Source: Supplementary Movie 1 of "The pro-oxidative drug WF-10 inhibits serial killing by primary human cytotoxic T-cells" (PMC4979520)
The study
The authors take primary human CD8+ T-cells, stimulate them with PHA and IL-2 to make cytotoxic T-cells (CTLs, effector cells), mix them with P815 mouse mastocytoma target cells loaded with the anti-CD3 antibody OKT-3, and test how WF-10, a pro-oxidative chlorite-containing drug, affects the CTLs' handling of targets.

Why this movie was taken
It is the control condition, CTLs not treated with WF-10; a companion movie shows WF-10-pretreated CTLs. The caption is empty, so this is inferred from the text and file order. Single brightfield panel, no fluorescent markers. The labels E and T presumably mark an effector cell and target cells; other cells are unlabelled. Methods: x60 water objective, 37 °C, 5% CO2, images every 2 min for 2 h; the file has many repeated frames, and whether it follows that interval is unsure. No clock or scale bar is visible in the frames supplied.

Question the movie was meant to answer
How does an untreated effector cell behave towards the target cells around it over time, and does the appearance of those target cells change?

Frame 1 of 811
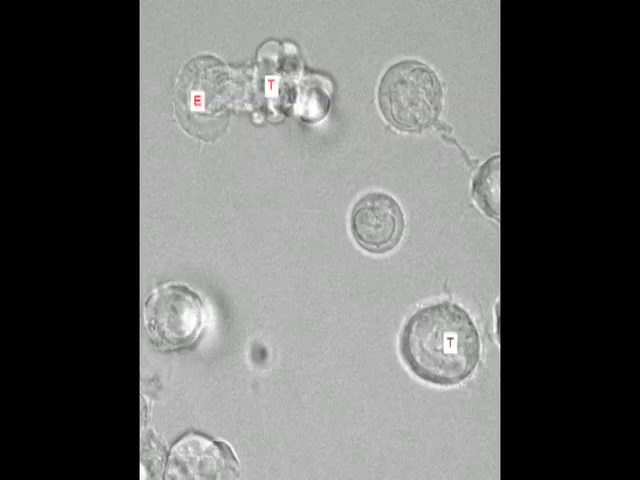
Human cytotoxic T cells are being filmed with P815 mastocytoma cells in a redirected-killing assay. OKT-3 sits on the tumour cells, probably held by their Fc receptors, and engages CD3, so any CTL can be triggered whatever its own antigen specificity. In such contacts elsewhere, CD3 signalling raises calcium, reorganises actin into a synapse, and brings lytic granules to the interface. Perforin then lets granzymes into the target, which dies by apoptosis, and the CTL can detach and kill again. This untreated control asks how the effector behaves before WF-10 is added to the comparison.

The system is already engaged. The labelled effector is flattened and low in contrast, joined by a broad granular bridge to a target broken into bright, rounded lobes. Lobes like these fit apoptotic blebbing, in which actomyosin contraction pushes out membrane freed from its cortex, so the lethal hit was probably delivered before filming began; the frame cannot show that this effector delivered it. The second labelled target remains round and smooth-edged with no effector against it, and serves as an internal comparison. A smaller unlabelled cell with a large, sharply outlined nucleus may be a lymphocyte, and a thin tether links two other cells. Whether the effector lets go and seeks the intact target is the open question.

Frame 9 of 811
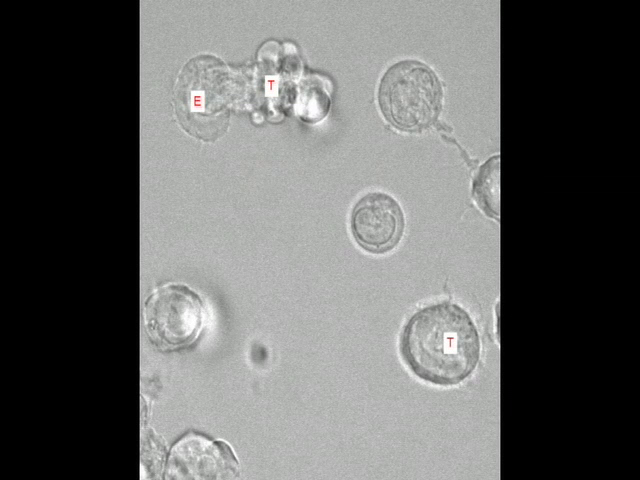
The effector and its blebbed target are seen here at a single time point held over several frames, so their stillness carries no biology. The granular bridge still joins them and the target keeps the same lobes, but neither arrest of blebbing nor a stable synapse can be inferred. New images arrive only every tenth frame of the file, giving 82 time points; at the stated 2 min these would span about 2.7 h, longer than the 2 h described, so the true interval stays unsettled.

The second labelled target shows no blebbing and no effector against it. I called it smooth-edged earlier, but it carries a fine thread at its upper margin and a faint fringe, probably a filopodium or retraction fibre and short surface projections. With the tether between the two unlabelled cells, it serves as the baseline for judging later detachment or killing.

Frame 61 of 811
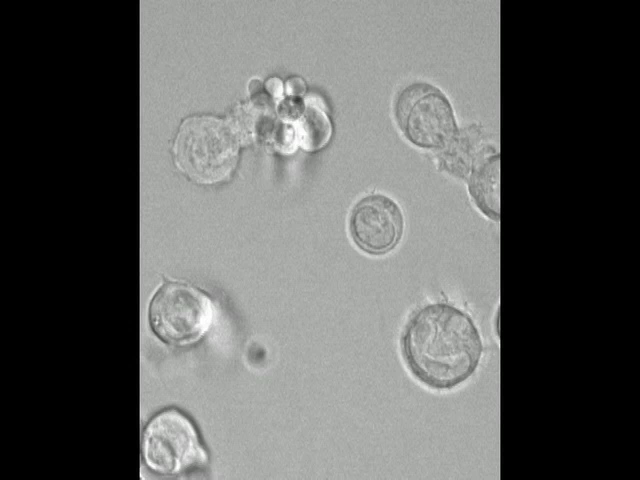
The effector stays attached to its dying target and reshapes itself instead of letting go. Its crescent-shaped lamella, spread on the side away from the target, draws in and the cell body rounds up, while the granular bridge narrows but never breaks. The conjugate shifts and pivots while the isolated round cell nearby stays put, so the effector is probably crawling and dragging the corpse, perhaps by a uropod. Brightfield cannot show whether a working synapse remains.

The target's lobes change in number, size and arrangement over these six imaging steps. Continued blebbing fits, though rotation of the cluster by the effector could contribute.

The intact target extends and reshapes fine projections but does not bleb, and no effector touches it. Elsewhere, the thin tether between two unlabelled cells has broadened into a ruffled, granular process and one cell has elongated, probably through actin-driven polarisation, with no blebbing yet visible in its partner.

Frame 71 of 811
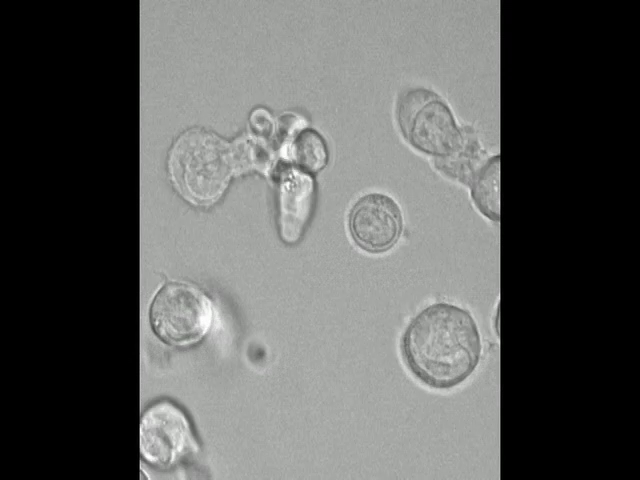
The effector still holds the dying target, and the corpse is reorganising rather than lying inert. In one imaging step its crown of small round lobes gives way to fewer, larger ones, which fits blebs retracting and merging under residual actomyosin contraction, with some rotation of the cluster.

A long, tapered body now hangs from the cluster. A blurred shadow lay there before, so it may have tipped into focus rather than grown. It could be a large fragment of the corpse, or a second, polarised lymphocyte attached to it; brightfield cannot decide.

The effector's junction is now a better-defined neck and its body has swung slightly, consistent with tension across a persistent adhesion, but it has not detached. The large round target loses most of its upper fringe without blebbing. In the other pair, the granular process becomes smoother and more compact while still touching its unblebbed partner.

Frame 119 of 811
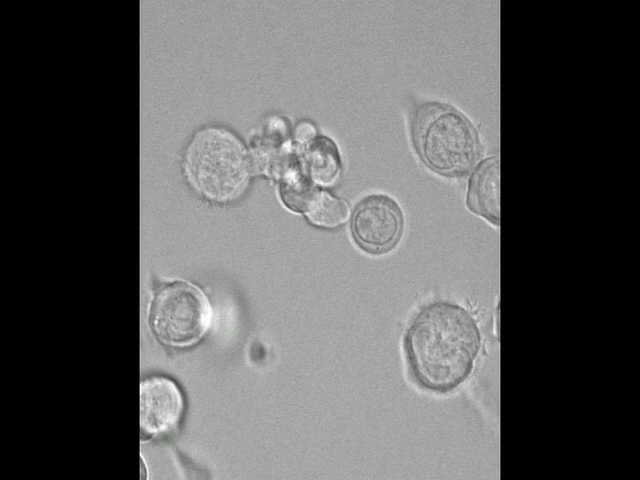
The dying target stays clamped to its effector while its longest lobe keeps changing shape. The tapered body shortens, pinches at a waist between its granular base and smooth tip, swings sideways, then bends until the pale tip meets the small round cell as the base rounds up with a dark, sharp edge. It shows no nucleus and shares the sharp, refractile outline of the neighbouring lobes, whereas the lymphocyte-like cells here are low in contrast with a visible nucleus. A large lobe of the corpse therefore fits better than a second polarised lymphocyte, though brightfield cannot exclude one; residual cortical contraction and rotation of the cluster could both move it.

The effector rounds further, keeps fine spikes along its free edge, and moves with the cluster, so adhesion outlasts the target's breakdown. The corpse's other lobes rearrange only modestly.

In the other pair, the granular process disappears as the polarised cell brings its nucleus-filled body up against its partner, leaving a pointed tail behind, probably a uropod. The partner becomes angular, perhaps deformed by the contact, but does not bleb. The large target, still untouched by any visible effector, regains tufts of projections and becomes irregular, also without blebbing.

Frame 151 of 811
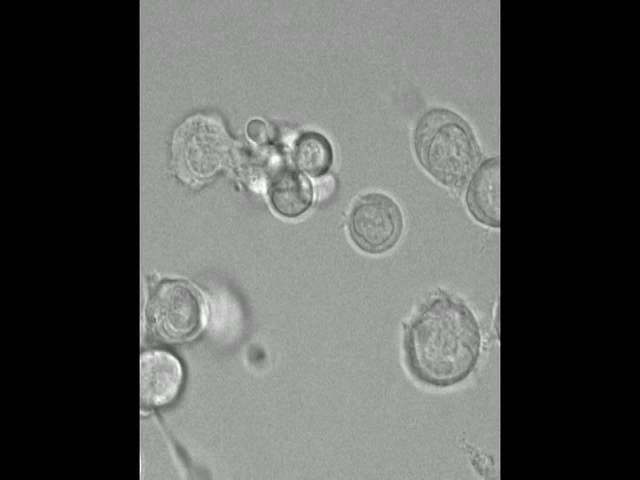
The effector re-spreads without releasing its victim: the rounded body flattens, pushes out a scalloped, ruffled margin and shows its nucleus more clearly. Refocusing helps reveal the nucleus, but the new outline suggests renewed actin-driven protrusion. Its neck to the corpse persists, though by the end the material there looks frayed and granular, perhaps an adhesion under strain or debris between the cells.

The target resolves into two large, sharply bounded spheres with fewer small lobes in view, consistent with apoptotic lobes rounding up as internal contraction fades. The lower sphere is the rounded base of the tapered body, and its pale tip draws back from the small round cell to sit as a smooth lobe behind it. That fate supports a mobile lobe of the corpse and leaves a second lymphocyte there unlikely.

Near the intact left-hand cell, a bright round cell moves up into contact, trailing a long, thin process. In the other pair, the polarised cell loses its pointed tail and its partner rounds up unblebbed. The large isolated target only reshapes its surface projections.

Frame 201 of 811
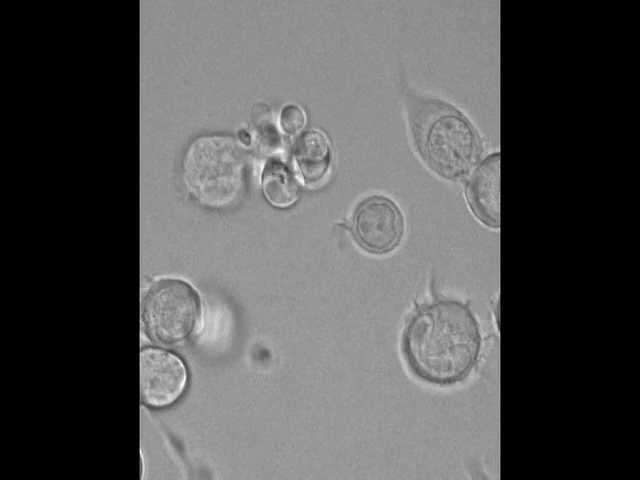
The effector keeps hold of the dying target but changes how it holds it. It first moves up along one side of the corpse, then swings back down, rounding from a ruffled sheet into a compact cell with a fine fringe. The frayed, granular material between them gives way to a short, narrow attachment, consistent with the adhesion shrinking while the effector crawls, although separation is not visible.

The corpse's two large spheres stay stable for most of the interval, then turn oval with dark inclusions and internal boundaries, while small lobes rearrange. Late fragmentation could do this, but rotation, overlapping lobes and a focus change could too.

The polarised cell beside its unblebbed partner draws out a long, tapered process away from the contact. A blurred shadow lay there before, so the tail I said was lost may have lifted out of focus. The large isolated target lengthens its spikes, one conspicuously, and the small round cell puts out a hooked projection; neither blebs, so breakdown remains confined to the engaged target.

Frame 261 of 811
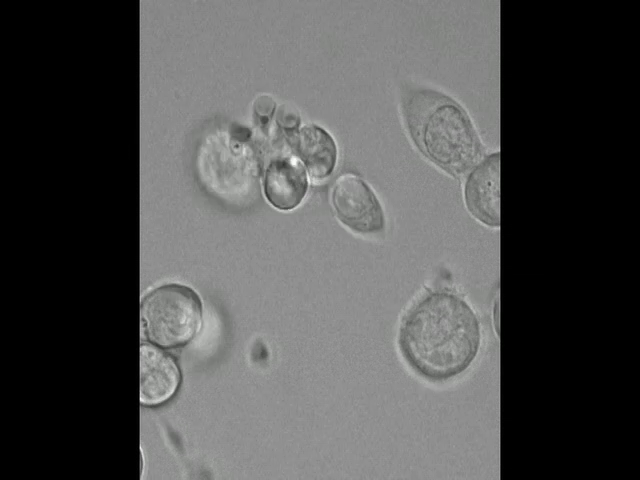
The small round cell with the sharply outlined nucleus becomes motile and heads for the corpse, which strengthens its identification as a lymphocyte, probably another effector. It withdraws its hooked projection and rounds up, tests one broad protrusion away from the corpse, then elongates and sends a granular process to the corpse's lower lobe. The process shortens as the cell body follows, ending close to the corpse with a tapered rear. Actin-driven protrusion followed by rear contraction would explain this sequence; whether the cell senses the corpse or met it by chance is unknown.

The labelled effector swings up, down and up again without leaving. Broad granular material again spans the junction, so the narrowed attachment I described was not a lasting step toward release. Its body blurs, perhaps lifting off the substrate. The corpse keeps two large lobes while small ones rearrange, so it has not visibly disintegrated.

The large target gathers a thick tuft, then largely retracts it, without blebbing. The polarised cell's tail shortens into a broad, blunt end, and its partner stays intact.

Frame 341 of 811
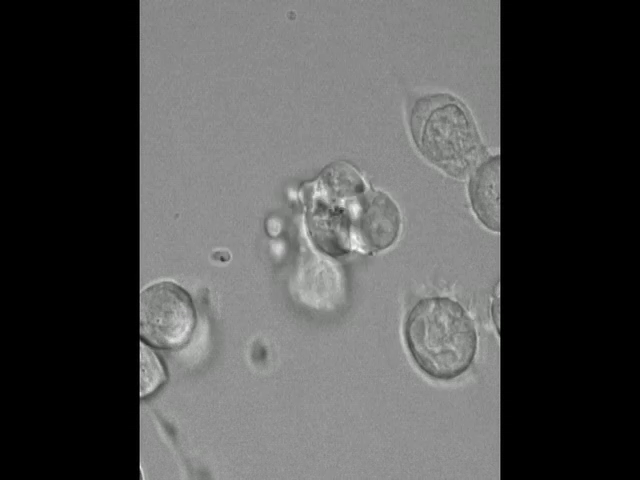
The dying target now has a second probable lymphocyte pressed against it while the labelled effector still hangs on. The newcomer first backs off on a granular tether, then closes in, flattens along the corpse as an angular sheet with its rear squeezed behind, and rounds up flush against it, losing its frayed tail. Arriving front-first and then gathering in the rear fits actin-driven attachment, perhaps through OKT-3 still on the corpse; whether it delivers granules cannot be seen.

The labelled effector, out of focus and probably lifted off the substrate, swings beneath the corpse, stretches into a teardrop and ends on a narrow neck, which fits crawling or drag against a persistent adhesion.

The corpse's small lobes fan out, and a small body with a dark inclusion ends up free nearby, probably a shed apoptotic body. Dark granules become conspicuous in its large lobes, whose boundaries then blur as they crowd together, so late breakdown now looks likelier than rotation alone.

The isolated target looks slightly smaller and shows sharper internal folds but does not bleb.

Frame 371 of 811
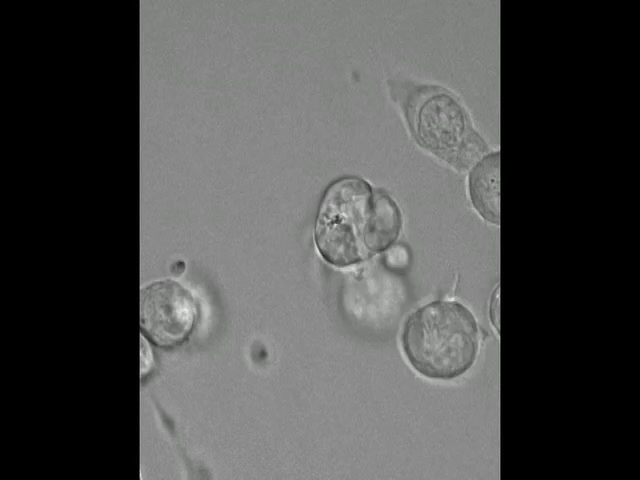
The dying target loses its lobed form: its crowded lobes give way stepwise to one smooth, oval body holding a clump of dark granules, without obvious overall enlargement. Relaxation of a failing cortex as apoptosis passes into secondary necrosis could do this, but lobes rotating out of view could too, and brightfield cannot show whether the membrane has ruptured. The small lobes on its far side draw close and vanish there; the bright sphere that appears beside the second probable lymphocyte may be one of them carried round.

That lymphocyte briefly flattens with a ragged edge, then rounds up behind a sharp cleft, still attached. The labelled effector, still lifted out of focus, swings beneath the corpse toward the isolated target and narrows the gap. Granular material still lies at its junction with the corpse, so release is not shown, nor is contact with the new target.

The isolated target trades its fringe for one prominent spike without blebbing. The polarised cell again extends a ruffled tail while keeping its partner contact.

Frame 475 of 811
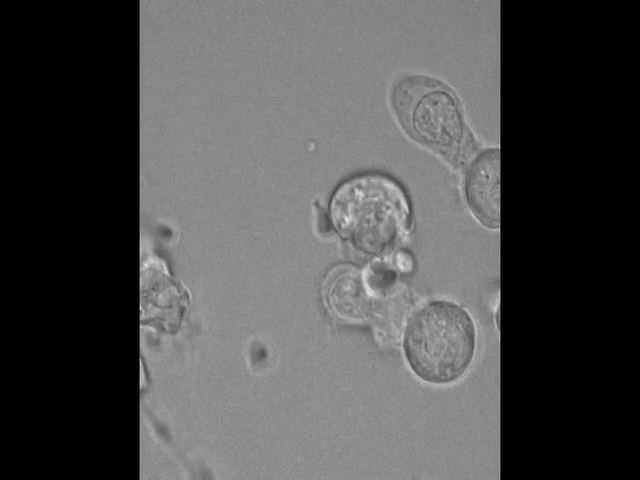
The labelled effector now engages the intact target while still beside its first victim, the first sign of possible serial killing here. After staying lifted and rounded, it sends a granular process across the gap, then quickly flattens into a broad lamella reaching the new target, its nucleus-bearing body lagging behind. It can be followed without a jump from the corpse to this contact, so it is the same cell. Actin-driven spreading would explain the move, and OKT-3 on the target could stabilise the contact, but brightfield cannot show a synapse or granule release. Material and small spheres, probably apoptotic bodies, still link it to the corpse.

The new target loses its spike and most of its fringe and becomes slightly oval, but does not bleb, so no lethal hit is evident.

The corpse curves into a cap around the second probable lymphocyte, or overlaps it. Its sharp outline persists, giving no support to my suggestion of secondary necrosis. At the field's edge, the intact left-hand cell itself turns angular and ragged while its lower companion slides almost out of view; death, spreading or refocusing could explain this. The polarised cell's tail merely comes and goes.

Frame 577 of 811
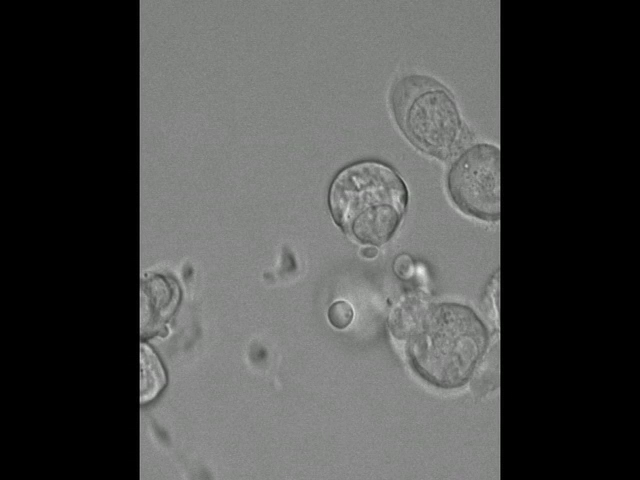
The first conjugate comes apart. A clear gap opens between the corpse, which keeps its own attached lymphocyte, and the effector beside the second target, leaving only small round bodies, probably apoptotic, between them. Meanwhile the effector's granular lamella gathers into a compact lobe against the second target, fitting retraction of spread membrane around a stable adhesion.

The effector's rear, which carried its nucleus, rounds up and then blurs, probably lifting off the substrate. A sharp little sphere riding on it is a probable apoptotic body, not the cell itself. Hazy material still reaches from the blurred rear to the lobe on the target, so one stretched effector is likelier than two cells, though the join is out of focus.

The second target broadens, becomes irregular and shows a new pale internal compartment late on. Early injury is possible, but an overlying cell or deformation could explain it; blebbing is absent. A process from a neighbour on its far side also reaches its margin.

The corpse still caps the lymphocyte, whose round nucleus is sharply outlined within paler cytoplasm and matches the small round cell's nucleus in size. The ragged left-hand cell becomes smoother, arguing against its death.

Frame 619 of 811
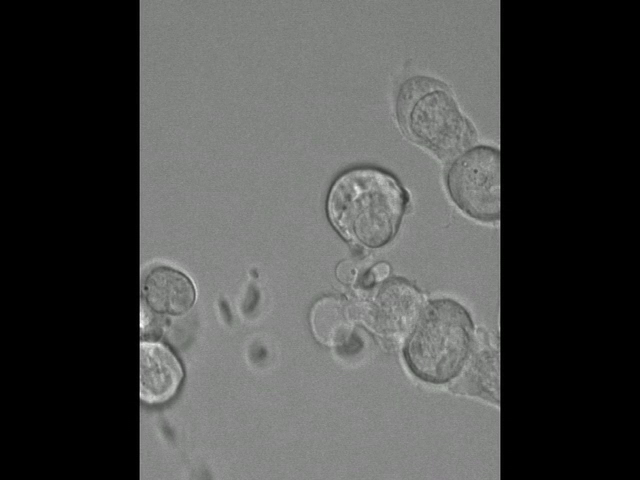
The second target is now held between cells on both sides, yet shows no visible death. The effector's blurred rear settles back, in one step, as a thin, pale lobe joined to the granular body on the target by a broad bridge, which supports a single effector. The lobe shows no clear nucleus, so the nucleus has probably moved forward into the granular body, leaving a spread or blebbed rear behind. On the target's far side, the neighbour spreads a broad, granular process against it, probably actin-driven.

The target becomes a narrower, smoother oval and its pale compartment grows less distinct, weakening my suggestion of early injury; neither contact reveals granule release.

The corpse draws out a short stalk, and small round bodies, probably apoptotic, crowd the gap toward the pale lobe. The separation I described may therefore still be crossed by debris or thin tethers. The attached lymphocyte's boundary softens, consistent with overlap, while the corpse stays sharply bounded and gains a dark knob.

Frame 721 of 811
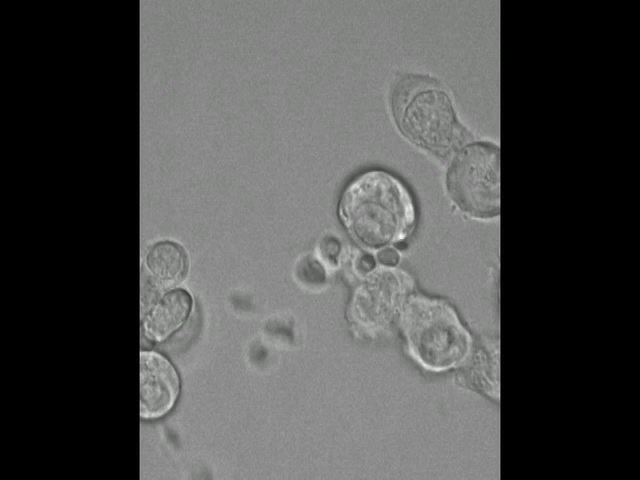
The second target now shows its first marked change while the granular effector stays pressed against it. Its oval outline holds for about half the interval, then a dense, round interior separates from a scalloped, ruffled margin and shrinks stepwise, by roughly a quarter in diameter, as the rim flattens. Neighbouring cells stay equally sharp, so a general focus shift does not explain it. Spreading of the periphery or early injury with internal condensation could, but without blebbing or breakup death is not established. The neighbour on its far side remains in contact.

The effector's pale lobe fades until only the compact, ragged body against the target is clear, now with a round nucleus in view. Retraction of the rear fits, with lifting out of focus possible. Dark, rounded bodies, probably apoptotic, remain nearby.

The first corpse loses its stalk and moves back toward them, nearly closing the gap, so the separation was not lasting. Its round inner body now appears completely enclosed. It still matches the second lymphocyte's nucleus in size, so that cell probably overlaps the corpse or has entered it; primary CD8+ T cells can enter cultured tumour cells (PMC3824662), but brightfield cannot tell the two apart.

At the left-hand group, a ragged cell enters, spreads, then rounds up, probably another motile lymphocyte.

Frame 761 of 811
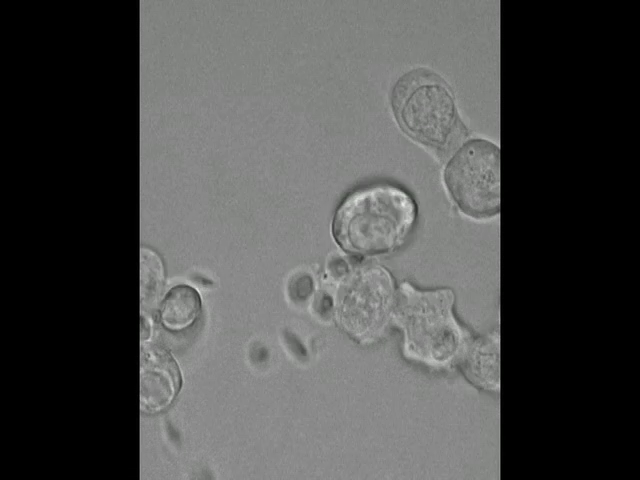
The granular effector tightens into a rounded oval while holding the second target. Its ragged margin draws in stepwise as its interior sharpens, fitting retraction of spread membrane around a lasting adhesion, with some help from focus.

The target flattens into an angular shape with pointed corners, and its dense interior becomes a smaller compartment on one side. Tension between cell contacts and adhesion sites could explain the corners; early nuclear condensation could explain the compartment, but so could spreading or a changed focal plane. It still does not bleb or break up, so killing remains unproven.

The first corpse moves down toward the effector and flattens into an oval, while the apoptotic bodies between them rearrange. Its round inner body, briefly indistinct, shifts through the interior yet stays surrounded by cytoplasm and keeps about the size of the second lymphocyte's nucleus. With that cell followed into the corpse without a gap, its nucleus fits better than the host's own, so the corpse's link to the original blebbed target stands; whether the lymphocyte lies inside, above or below it is still open.

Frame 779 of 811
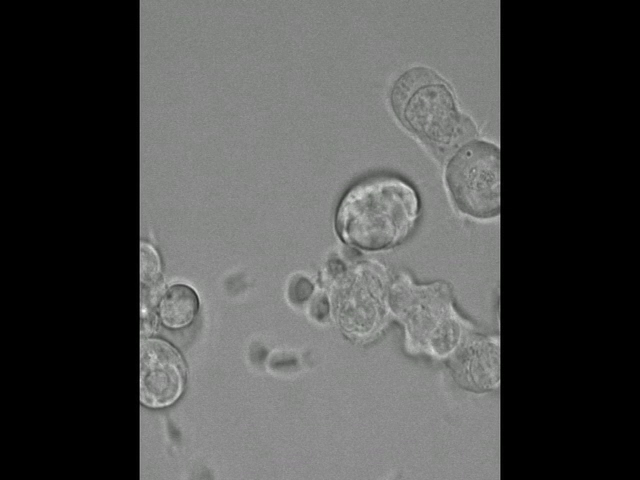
The granular effector keeps hold of the second target and loosens its outline again. Its compact oval gives way in one step to a ragged, frilled margin around an inner contour, so the tightening I described was a passing shape change, perhaps part of a cycle of actin-driven protrusion and retraction, with some contribution from focus.

The target stays angular, but a rounded lobe now lies against the effector, and its inner compartment is rounder and no smaller, pressed toward the neighbour on the far side. This weakens my suggestion of nuclear condensation: a displaced nucleus or overlap with the neighbour fits as well. It still neither blebs nor breaks up.

In the first corpse, the round inner body loses its clear boundary among mottled cytoplasm while the outer edge stays sharp. Rotation or refocusing could hide a lymphocyte's nucleus in this way, and membrane rupture is not evident. The polarised cell bulges, with fine projections, beside its intact partner.

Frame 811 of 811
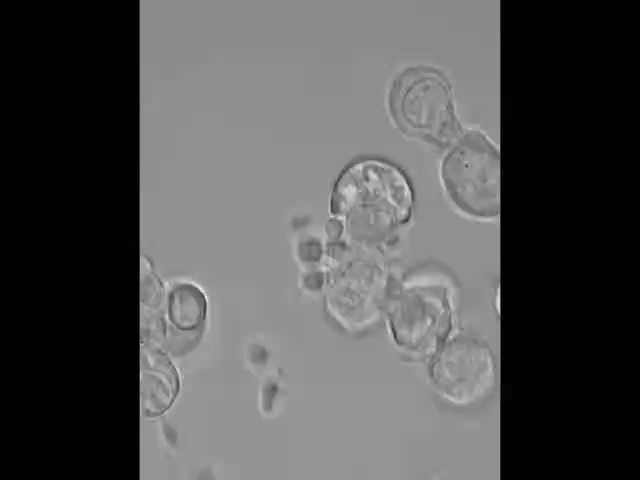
The first corpse opens like a cap around the body inside it, which slides to the margin facing the granular effector and ends partly outside, between two rims of dark outline. That supports a second lymphocyte capped by, or emerging from, the corpse, although a large bleb being extruded remains possible. The corpse also moves into contact with the effector, with apoptotic bodies crowding the junction.

The effector keeps its grip, its nucleus becoming distinct above a frilled skirt. A small lobe of uncertain origin swells beside its contact with the second target. The target's interior first widens again into a large, round compartment, so the earlier shrinkage was not irreversible nuclear condensation; the angular sheet then contracts into a compact, creased body with a pale crescent, probably a lamella or bleb. The far-side neighbour rounds up but stays attached. Cortical contraction or early injury could explain the target's change, but compression blurs the last frame and no breakup is visible. The untreated effector therefore shows lasting adhesion and probable serial contact, but not a proven second kill.

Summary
In this redirected-killing assay, OKT-3 on P815 cells engages CTL CD3. In other work such contacts direct perforin and granzymes into the target; none of these molecules is visible here. Times are frame numbers: the image changes only every tenth frame, giving 82 time points, and the real interval is uncertain.

At frame 1 the labelled effector already holds a blebbed, probably apoptotic target, so the start of killing was missed. Through frames 61-341 it rounds, re-spreads and swings around the corpse without clearly releasing it, while the lobes rearrange. A small round cell, probably a second lymphocyte, reaches the corpse by 261 and is pressed against it by 341. The corpse becomes one smooth granular body by 371, then caps or overlaps that cell.

By 475 the labelled effector spreads onto the second target. A gap opens between it and the corpse from about 481, is nearly closed again by 721, and ends in contact by 811. The second target stays smooth until about 665, then becomes ruffled with a dense interior by 721, angular by 761, and compact and creased by 811.

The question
The movie answers partly. The untreated effector remains motile and adhesive: it stays with a dying target (frames 1-475), then leaves it while attached to a second one (475-811). It can be followed step by step to that contact; its rear goes out of focus around 561-600, but a broad bridge joins both parts at 601-619.

Target appearance does change. The first target goes from blebbed lobes (1) to a smooth granular body (371) and an open cap (811). The second keeps a rounded outline while isolated (1-371) and changes markedly only after contact (671-811). Its interior shrinks and then widens again, suggesting injury or deformation but not proven death. The first lethal hit is not seen and brightfield cannot show granule release. In the companion movie, presumably the WF-10-pretreated CTLs, the labelled effector stays at its blebbed target through all 65 time points, coming close to an intact target without settling on it. This fits delayed release, but compares only one effector per condition.

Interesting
1. The effector stays attached to a visibly dying target for about 47 imaging intervals, roughly 1.5 h if each is 2 min. Persistent OKT-3 engagement or slow synapse dissolution could explain this; in other work CTLs end signalling by shedding engaged receptors into ectosomes (PMC7614748). Attachment is fairly certain, its cause is not. Calcium and LFA-1 imaging, with varied OKT-3 dose, would test it.

2. The first target's lobes become one smooth body, which later caps a round inner body. That body matches the second lymphocyte's nucleus in size, so a lymphocyte overlapped by or entering the corpse is likelier than the corpse's own nucleus. Confidence is moderate for both the shape change and the nucleus, low for true entry. Differently labelled CTLs and targets, propidium iodide, annexin V and confocal stacks would separate these.

3. The polarised cell is joined to its partner throughout, by a tether at frame 1 and closely from about 101 to 811, without blebbing in either. It may be a non-lethal CTL-target contact, or two cells of the same type. Confidence is high for survival of visible shape, low for identity. CD8 labelling with a granzyme B or caspase reporter would test it.

